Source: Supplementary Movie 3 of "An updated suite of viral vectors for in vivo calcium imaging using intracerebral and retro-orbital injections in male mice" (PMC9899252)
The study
The authors deliver genetically encoded calcium indicators to the mouse brain with AAVs, either into the bloodstream behind the eye (retro-orbital) or directly into the cortex, and compare indicator versions, including ones tagged with peptides meant to keep them in the cell body.

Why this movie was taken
It is an example of neurons in primary visual cortex (V1) expressing EE-RR-jGCaMP8m after retro-orbital injection, like Supplementary Movie 2 but at higher optical zoom. jGCaMP8m is a green calcium sensor (shown in grey, brighter when calcium rises), here with the EE-RR soma-targeting tag and a synapsin promoter. Single-panel two-photon imaging through a cranial window in an awake, head-fixed mouse on a running wheel; 920 nm excitation. Acquired at 30.9 Hz, video averaged across 20 frames. Depth, time after injection, scale, playback speed, and whether the mouse was in darkness or seeing gratings are not stated for this movie.

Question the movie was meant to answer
With this tagged sensor delivered through the blood, what signal is seen in cell bodies and in the tissue between them, and does it change over time?

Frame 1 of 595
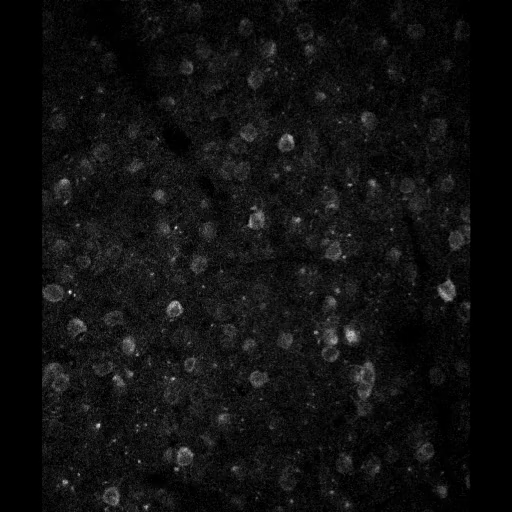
Neurons of the mouse's primary visual cortex have taken up AAV carried to them by the blood and, under the synapsin promoter, make jGCaMP8m. When a neuron fires, voltage-gated channels admit calcium, which binds the sensor's calmodulin domain and raises its fluorescence until pumps and buffers clear the ion. Axons and dendrites packed between the cell bodies carry calcium signals too, and in ordinary GCaMP imaging this neuropil glow contaminates somatic readings. The EE-RR peptide is meant to hold the sensor near the soma, so the movie tests how clean and how changeable the somatic signal is.

At this moment many somata hold sensor, but most are dim, probably because they are near resting calcium. Several show a brighter cytoplasmic ring around a darker nucleus, the pattern expected of healthy cells that exclude the sensor from the nucleus. A few neurons are much brighter, through recent spiking, higher expression or better focus; one frame cannot separate these. The neuropil is dim but not empty: it glows less than the brighter somata yet well above the vessel shadows, so fine processes probably keep some sensor, with out-of-focus light adding to it. Scattered puncta are probably neurites cut in cross-section. Unlabelled dark gaps and bands are probably blood vessels or their shadows. Averaging 20 frames blends about 0.65 s of activity, blurring individual transients.

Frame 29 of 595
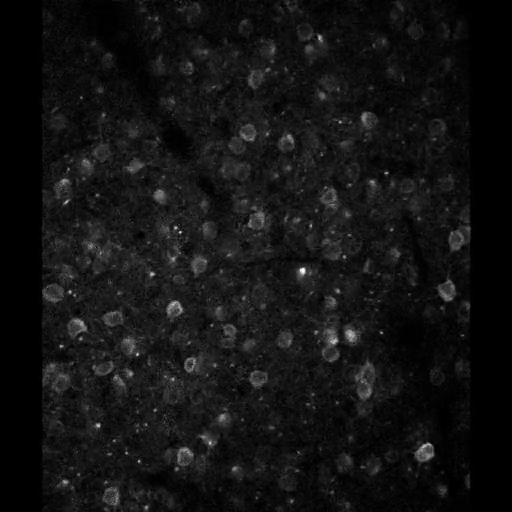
Most of the labelled population stays near its starting calcium level for much of this interval, then several cells and the neuropil change together near its end. A neuron near the lower right edge, previously a faint ring, becomes one of the brightest somata while its nucleus stays dark. This fits a burst of spikes opening voltage-gated calcium channels and loading the cytoplasmic sensor. A compact spot near the centre brightens even more sharply; it could be a neurite or the edge of an active soma.

The diffuse glow between somata rises with them, to about a fifth above its level at frame 1, and most of that extra rise comes after frame 25. Cells and vessel shadows keep their places, and many somata gain little, so a change of plane or of laser power explains it poorly. Sensor left in axons and dendrites is therefore probably reporting a burst of shared activity in the neuropil, perhaps during arousal or visual input, although light scattered from cells above and below may add to it. The bright, filled cell in the central-right cluster persists, favouring high sensor content or sustained calcium over a brief transient.

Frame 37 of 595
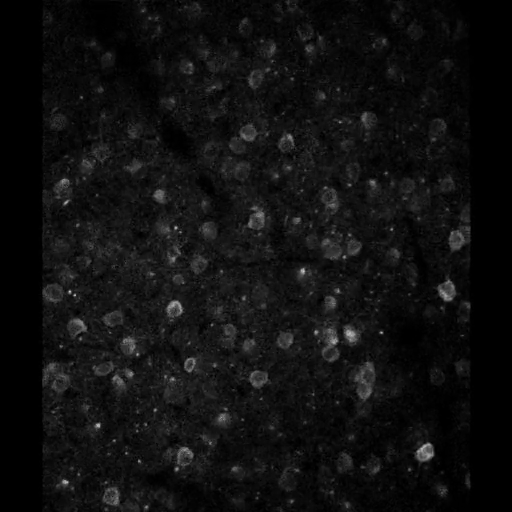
The lower-right neuron completes the rise and begins the fall of a calcium transient: its cytoplasmic ring brightens further, peaks near frames 32–34, then dims while keeping its shape and dark nucleus. Its spiking probably slows, and pumps and exchangers then clear calcium so the ion leaves the sensor. Nearby somata stay nearly steady, which favours activity in this cell over a local focus change. Its true decay is hidden, because each displayed frame blends activity over an averaging window about seven displayed frames long.

The compact central spot is already at its peak, holds it until about frame 33 and then falls slightly ahead of the lower-right neuron. The neuropil follows the same course: its glow peaks near frame 31 and has lost about a fifth by 37, as a soma and puncta near the top fade too. The tissue structure holds its place, so this looks like the end of a shared burst of activity in somata and neurites rather than the brain settling back after movement. A soma right of centre, beside an already visible neighbour, emerges as a clear ring as the others fade.

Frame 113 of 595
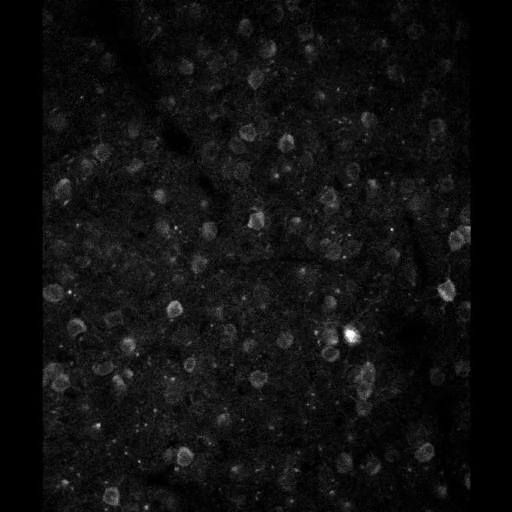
Individual neurons fire at scattered times, then a small group fires together, while most of the population stays near baseline, as expected of sparse cortical activity. The lower-right neuron returns to a dim ring early and stays there, completing its transient. A soma near the lower edge flares alone near frame 86, and a ring-shaped soma below and left of the central-right cluster brightens mildly at about the same time.

Around frames 101–107 several separated cells rise in step: the soma at the lower end of the large vessel shadow, one at the top of the field, the compact central spot and, more weakly, a spot left of centre. Neighbours stay steady, so real activity is likelier than brain movement, and shared input or arousal could have recruited them.

At the end, the filled cell in the cluster jumps to become the brightest soma. Its sensor was therefore not saturated, so its earlier glow probably reflects high expression or moderately raised calcium, with a burst of spikes now adding more. A thin process running obliquely beside it becomes visible at the same time, probably its dendrite. Fine processes also show around a soma below the cluster. EE-RR retention is thus strong but incomplete: some neurites hold detectable sensor, while the wider neuropil stays dim and changes by only about a tenth.

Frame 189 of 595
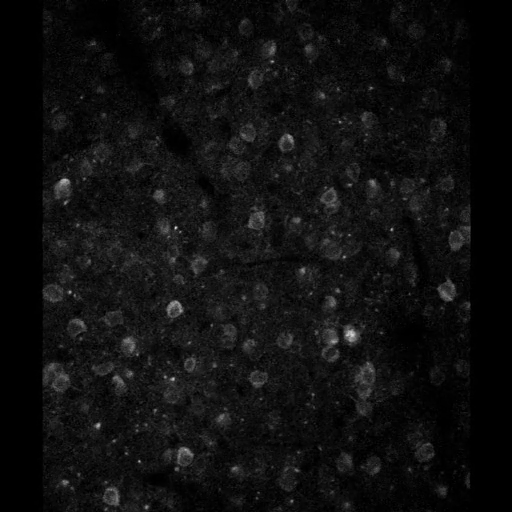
The filled neuron in the central-right cluster clears most of its calcium early in the interval, then stays moderately bright. The oblique process fades with it, supporting its identity as that cell's dendrite. Around the same time, a small soma left of centre flares alone and soon returns to baseline.

Late on, near frame 177, several neurons in the left half become active together. The soma at the left edge rises most, while a neighbour, two cells higher up on either side of the large vessel shadow, and a compact spot left of centre also brighten. Other somata and the vessel shadows stay in place, so spiking explains this better than brain movement. Shared visual input, local connections or arousal could have recruited them. By the end most have dimmed, but the left-edge soma remains raised, probably after stronger or longer firing. A faint curved process near it shows only during this event. The neuropil also rises briefly, by roughly 15% across the field and most around the left-edge group, so processes between the cells still report some calcium despite the EE-RR tag.

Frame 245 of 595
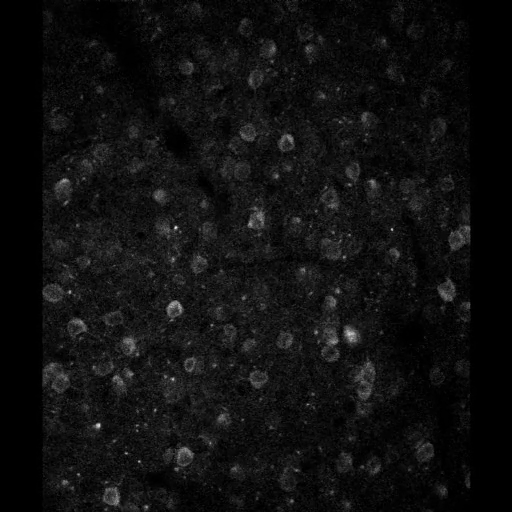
The filled neuron in the central-right cluster fires again. After a brief dip its soma flares to the brightest in the field, falls within about nine frames, and settles at its usual moderate glow. A fine process beside it shows clearly only with the flare, strengthening the case that it is this cell's dendrite. Such repeated recovery argues against a dying, calcium-overloaded cell, although high expression could still explain its bright baseline.

Overlapping neurons right of centre take turns: the upper ring fades early, then its lower neighbour brightens briefly along one edge. Because one falls before the other rises, the somatic signals are separable even between touching cells. Later, a dim soma beside the large vessel shadow flares alone and returns to baseline.

The left-edge soma continues clearing calcium, finishing the earlier group event. Neuropil stays dark throughout, so this sparse activity is read mainly from cell bodies.

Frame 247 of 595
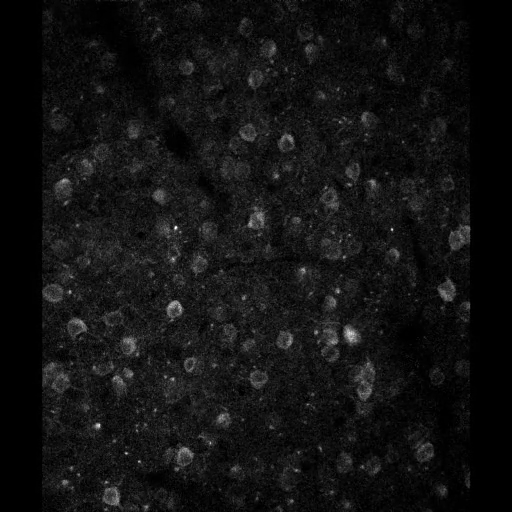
V1 neuropil and a few neurons brighten together within two frames. The glow between cell bodies gains about 15% across the field, so sensor left in axons and dendrites is probably reporting the start of a shared burst of activity. Out-of-plane cells could add to it, but tissue structure keeps its place, which speaks against a focal shift.

Some somata rise well beyond this background. The clearest is a ring-shaped soma left of the central-right cluster, whose cytoplasm brightens by about a third while its nucleus stays dark, as expected if spikes admit calcium faster than pumps remove it. The soma at the bottom of that cluster barely changes, so neither neuropil nor a general rise in light can account for the whole of the ring's gain.

Two dim somata near the large vessel shadow, one beside it and one farther left, also brighten, as does the compact central spot. Meanwhile the paler partner of a touching pair in the lower left fades. The filled neuron rises above its moderate glow too. The neuropil is still dimmer than the active somata, but it is no longer steady between them.

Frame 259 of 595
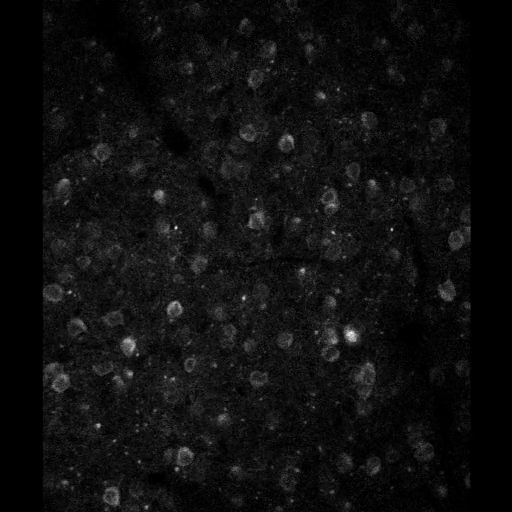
V1 neurons fire in a staggered sequence on top of the strongest diffuse neuropil rise so far. The glow between somata peaks near frame 251, almost a third above its usual level, and is back at baseline by 259. Vessel shadows stay dark and the tissue keeps its structure, so synchronous calcium in axons and dendrites is the likeliest source, with scattered light from other depths as a second possibility. In other work, V1 neuropil activity is coherent over at least 200 μm [PMC5519560], which fits so broad a rise.

Individual cells keep their own timing. The soma beside the large vessel shadow, which was only suspected of activity last time, flares by frame 251 and falls by about frame 255, so spiking now looks the better reading. The compact central spot rises with it but stays bright longer, then drops quickly. A faint halo surrounds it, so it may be the edge of a soma or a process crossing the plane. The lower partner of the lower-left touching pair and a soma left of the large vessel shadow peak later, near 255, while the ring left of the central-right cluster dims. This suggests calcium rising in some cells as others clear it. The neuropil event shows that EE-RR retention does not silence the tissue between them.

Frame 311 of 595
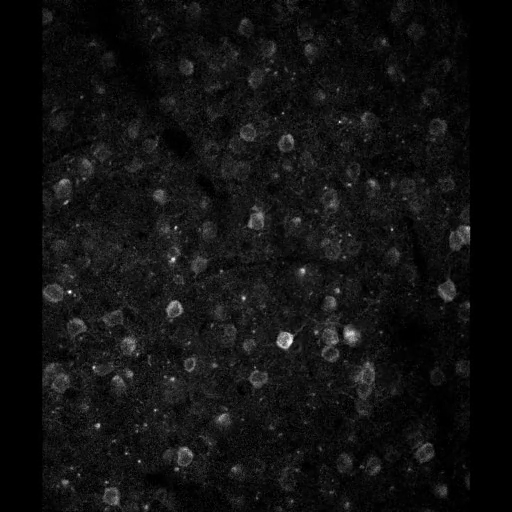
The ring-shaped neuron left of the central-right cluster fires its strongest burst so far. Its soma stays dim through frame 302, then becomes the brightest in the field by frame 311, while its neighbours in the cluster hold nearly steady. A thin process extending from it toward the cluster appears with the flare, probably its dendrite, so calcium sensor is again detectable beyond the soma despite the EE-RR tag.

Before this, single cells fired in turn: one low in the field near frame 267, a soma left of the large vessel shadow near 279, and a soma left of centre around 285, which was back near baseline soon after 294. The filled neuron and a bright lower-left soma meanwhile slowly cleared calcium.

At the end, a soma in the lower right, one of a touching pair at the right edge and a compact spot left of centre also brighten. Shared input or arousal could recruit them together. The neuropil rises with them by about a tenth, evenly across the field and with tissue structure unchanged, which fits a weak shared rise better than movement in depth.

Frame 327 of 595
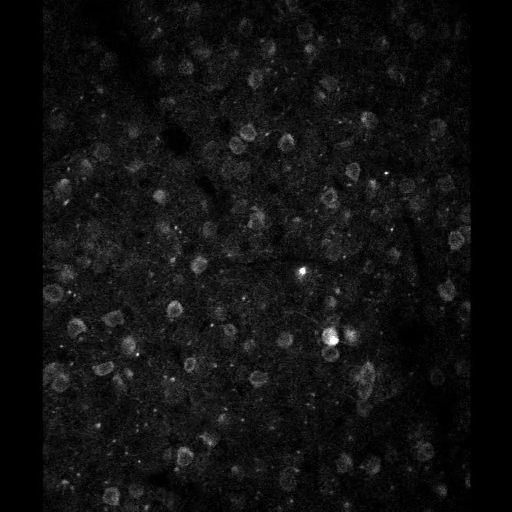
The ring-shaped neuron left of the central-right cluster ends its burst and clears its calcium. Its soma stays bright through about frame 315, falls most steeply by 319 and is near baseline by 324. The thin process toward the cluster fades with it, supporting its identity as that cell's dendrite.

Activity then appears elsewhere. The ring-shaped soma beside the filled neuron starts brightening around frame 324 and is brightest in the field by 327, while the filled neuron and the ring below hold nearly steady, so their somatic signals remain separable. Its glow is concentrated on one side, perhaps thicker cytoplasm or an overlapping process. A faint curved process nearby may be its dendrite. The compact central spot climbs over the same frames, so shared input is possible, though coincidence is too.

The compact spot left of centre peaks near frame 316, then fades. Several rings sharpen late in the upper field without flaring, perhaps from weak activity or slight focal movement. The neuropil stays dimmer than the somata but holds its modest rise, ending the interval about a tenth above its usual level, so some diffuse activity accompanies these bursts.

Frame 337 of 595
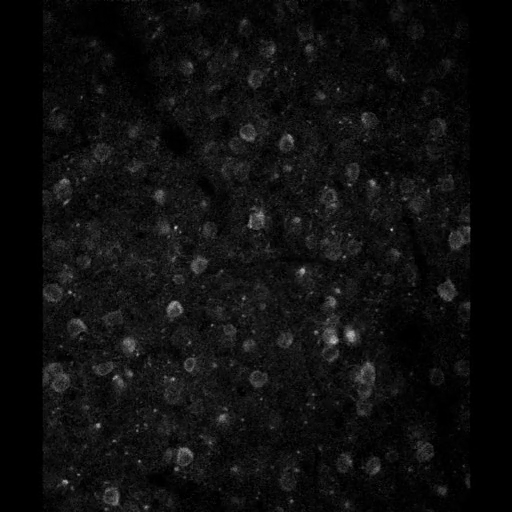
The ring-shaped neuron beside the filled one ends its burst and begins clearing calcium. Its soma peaks near frame 329, has lost half its rise by 333 and is a much dimmer ring by the end, still brighter on its lower side. The thin curved process near it fades too, supporting its identity as that cell's dendrite. The filled neuron and the ring below stay visible, so loss of focus is unlikely to explain the whole fall.

The compact central spot declines over the same frames, leaving a faint round halo with the spot off-centre, as if it lies against or within a soma. Matching rises and falls make shared input more plausible, but one episode cannot establish it.

The angular soma near the centre gains a sharper outline and short processes, while several pale rings and a bright punctum elsewhere disappear. The neuropil loses about 15% of its glow over the same interval, from slightly raised to just below its usual level, so the fading rings may share in a general fall of activity. A slight focal shift could add to the turnover, and the angular soma's brightening may not be spiking.

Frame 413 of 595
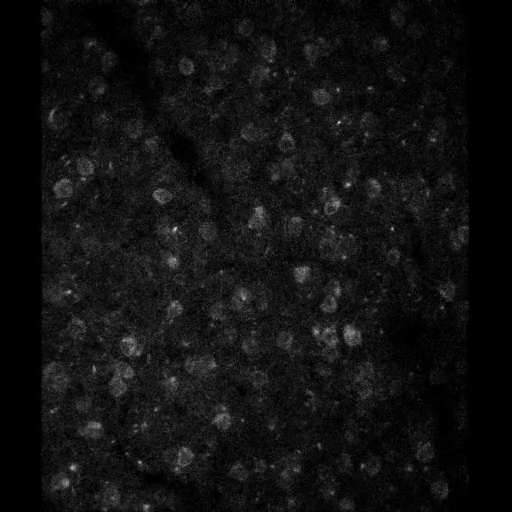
V1 neurons fire sparsely until about frame 410, then the brain probably moves in depth, bringing a different layer of cells into focus. Before the shift, single somata brighten over steady neighbours: the one left of the large vessel shadow and a ring in the lower left near frame 375, a soma left of centre peaking near 386, then the left-edge soma and compact central spot at 400. This staggered order fits separate bursts of spikes.

Between frames 410 and 413 many rings vanish, others appear across the field, and the vessel shadows change shape. Calcium alone would not redraw vessels, so dimming here cannot be read as silence. Running or a posture change could be the cause, but neither is visible.

The compact central spot now widens into a rounded soma, supporting the idea that it was a cell's edge. The filled neuron shows a darker interior, so its filled look probably came partly from a cut above or below the nucleus, rather than sensor content or calcium alone. Neuropil remains dimmer than the somata.

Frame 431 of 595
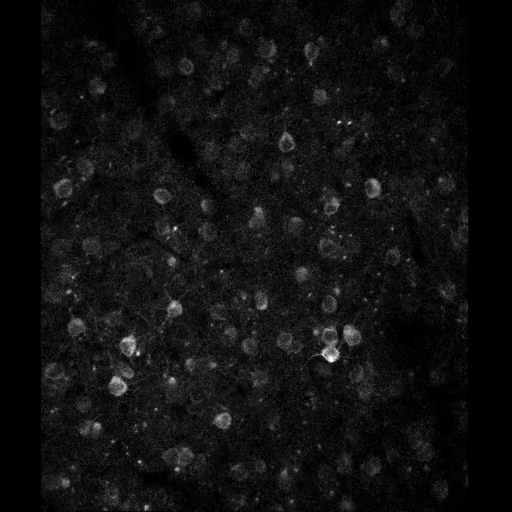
The brain reaches its greatest displacement near frames 415–417 and then settles at a plane that still differs from the starting one, while V1 neurons fire in sequence. Between frames 419 and 422, blurred rings sharpen across the field and a fine branching vessel shadow appears left of centre. The tissue glow also peaks then, so neuropil activity and the change of plane cannot be separated. The rounded central soma shrinks only partly, beside a separate ring, as expected if it belongs to a cell lying mostly at another depth. Many cells seen before the shift stay missing, so the return is incomplete.

Once focus steadies, activity is easier to read. The lower cell of the overlapping pair right of centre flares near 422. The soma just above the lower-left touching pair is bright by frame 422, peaks near 426 and falls by 431, as expected when calcium is cleared after a burst. As it fades, the pair's lower partner brightens, and the lowest soma of the central-right cluster rises from barely visible at 425 to brightest in the field. Its neighbours change far less, favouring spiking. Short processes leave both flaring cells, so the sensor still reaches their proximal dendrites, while the wider neuropil stays dim.

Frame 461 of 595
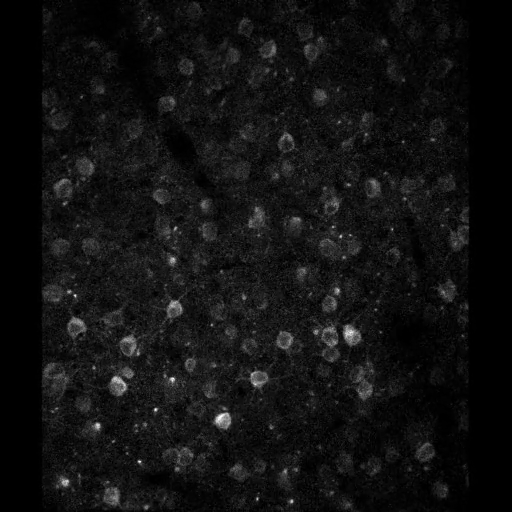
V1 neurons within the central-right cluster fire one after another while the brain stays at its shifted depth and probably drifts slightly. The cluster's lowest soma is already dimming by frame 436 and is a moderate ring by 441, so its burst has ended and calcium is being cleared. The filled neuron beside it rises as this one falls, peaks near 449, then declines more slowly, perhaps because it keeps firing. Its oblique process shows again around the peak, as expected for its dendrite, while the middle soma changes little. The order alone does not show that one cell drives the next.

Other bursts are scattered. A soma low in the field, below and left of the cluster, stays bright throughout and becomes the brightest cell by 461, which suggests prolonged firing. A soma in the upper right glows near 441 and is gone by 451. A faint ring between that low soma and the cluster flares only at 461, with short dendrite-like processes on both sides.

The branching vessel shadow left of centre fades and new rings appear near the right and lower edges, so focus may explain some slower changes. Neuropil stays dimmer than the somata, with only a slight rise at the end.

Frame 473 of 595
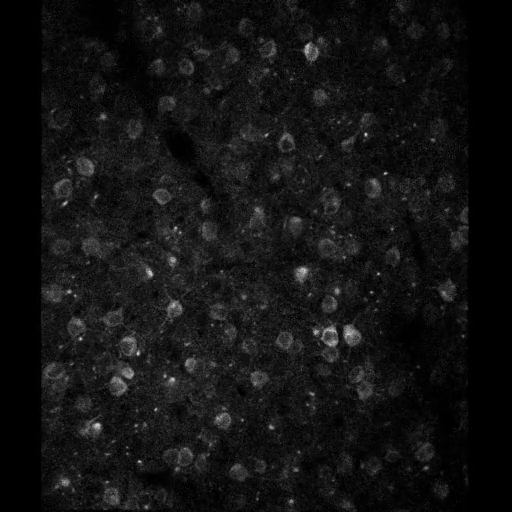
Two V1 somata finish their bursts, then several others and the neuropil brighten together. The ring-shaped soma below and left of the central-right cluster, just lighting up last time, peaks around frames 463–465, drops sharply by 467 and is dim by 469. Its short processes fade with it, so they are probably its dendrites. The soma below it falls more gradually over the same frames, probably because firing tapers off while pumps clear calcium.

By frame 471 the compact central spot, a spot left of centre and a soma in the upper right brighten together, and the middle soma of the cluster starts to follow. The filled neuron beside it declines slightly, which argues against bleed-through. Between frames 469 and 473 the glow between somata also gains about a fifth, most on the left side of the field, so residual sensor in axons and dendrites probably reports the same shared event. A lamp or laser change would not be so uneven. Pale rings also sharpen in the upper left, so slight focal drift may contribute.

A soma left of centre shows several radiating processes throughout without flaring, so EE-RR leaves some sensor in its proximal dendrites.

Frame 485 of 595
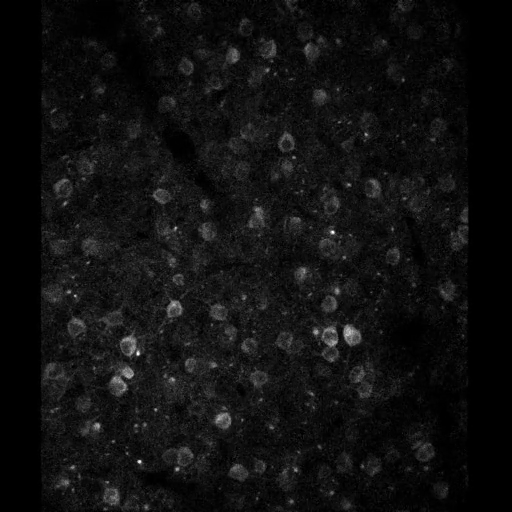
V1 neurons and neuropil that brightened together last time now clear their calcium together. The compact central spot, the spot left of centre and the upper-right soma stay bright through frame 475, then fall to near baseline by about 480. The glow between somata peaks at the same time, roughly a quarter above its usual level, and has lost nearly all of that rise by 485. This matched rise and fall keeps shared input or arousal plausible for somata and neurites alike. Small pale rings appear left of centre and near the middle over the same frames, and a soma just above the left-edge one fades to a faint ring, so some of the somatic loss may be cells leaving the plane.

The middle soma of the central-right cluster follows its own course. It peaks near frames 477–479, its nucleus still dark, and has partly dimmed by 485, while the filled neuron beside it ends slightly brighter. That supports separate somatic signals.

New activity is scattered: an upper-field soma brightens around 479–481, and one below centre rises by 485. The neuron left of centre keeps its thin processes.

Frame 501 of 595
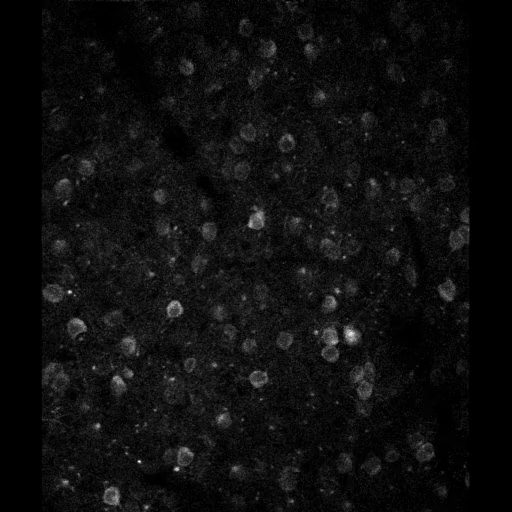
The brain returns to nearly its starting depth, mostly between frames 496 and 501, while the angular neuron near the centre probably fires. The rings and vessel shadows seen before the earlier displacement reappear, so that displacement was reversible and the missing cells were never lost.

The angular neuron's soma brightens from about frame 490, peaks near 495 before most of the return, and stays raised, and a thin process reaches from it toward the lower left during the rise. That fits spikes loading both soma and proximal dendrite with calcium, although its changing outline means better focus may add to the gain.

In the lower left, the soma above the touching pair dims by 501, as does the soma below centre. The change of plane means neither can be read simply as calcium clearance. The neuron left of centre loses its radiating processes while its soma stays a bright ring, so the processes more likely left the plane than lost calcium. An elongated soma also appears beside the right-hand vessel shadow, and the filled neuron looks filled again, as expected from the original cut. The rings brightening below the centre and at the right edge by 501 are therefore ambiguous. Neuropil dims slightly.

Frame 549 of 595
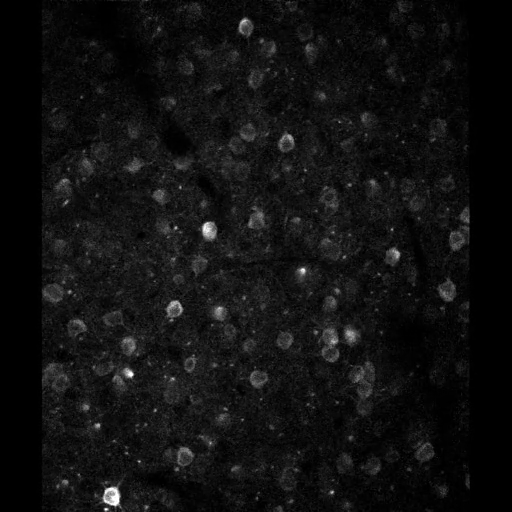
V1 neurons fire a few separate bursts at first, then a scattered group becomes active together by 549. The upper-central soma flares near frames 513 and 530 and is back near baseline afterwards. The soma at the lower end of the large vessel shadow also fires a clear transient near 529, joined by a small rise in the angular neuron.

From about frame 543 that vessel-side soma flares more strongly. The lowest bright soma in the lower left, the compact central spot, a soma toward the right-hand vessel shadow, a spot left of centre and a soma at the top follow within a few frames. The vessel-side soma, the top soma, the central spot and this spot left of centre also rose together near frames 101–107, which strengthens the case for shared input, although arousal could do the same. The spot left of centre that rose near 471 is a different one and stays quiet here.

The lower-left soma keeps a dark nucleus while short processes radiate from it, probably proximal dendrites retaining some sensor. The angular neuron dims as the others fire, so the rise is not general to all somata. The neuropil glow does rise, by about 15%, and the tissue keeps its structure, so diffuse activity in neurites probably accompanies the group.

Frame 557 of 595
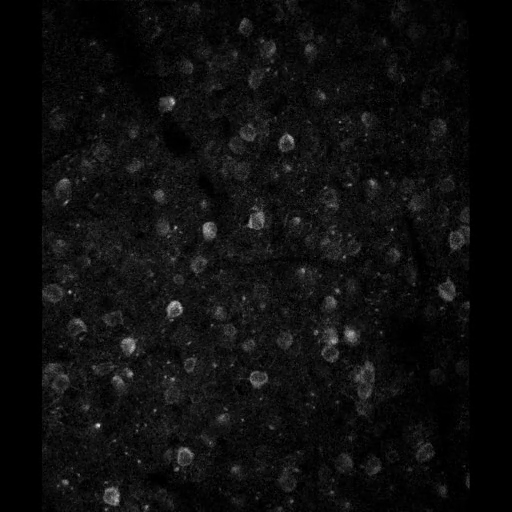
The neurons that fired together last time stop bursting and clear their calcium, each at its own pace. The soma toward the right-hand vessel shadow falls fastest, fading to a pale ring by about frame 553. The central spot, the spot left of centre and the top soma decline over several more frames. The soma beside the large vessel shadow declines more slowly and is still fairly bright at 557, so it probably fired longer or loaded more calcium. The lowest lower-left soma dims to a moderate ring as its radiating processes fade, supporting their identity as its proximal dendrites.

Most vessel shadows and many rings hold their places, so the shared fall is mainly calcium clearance. As the group fades, a soma higher along the large vessel shadow flares alone from about 554, and the angular neuron brightens again. The latter's outline also sharpens and a lower-right cluster changes shape, so slight focal drift may contribute. The neuropil loses the modest rise it had gained with the group, about 15% of its glow, so diffuse activity ends with the somatic event.

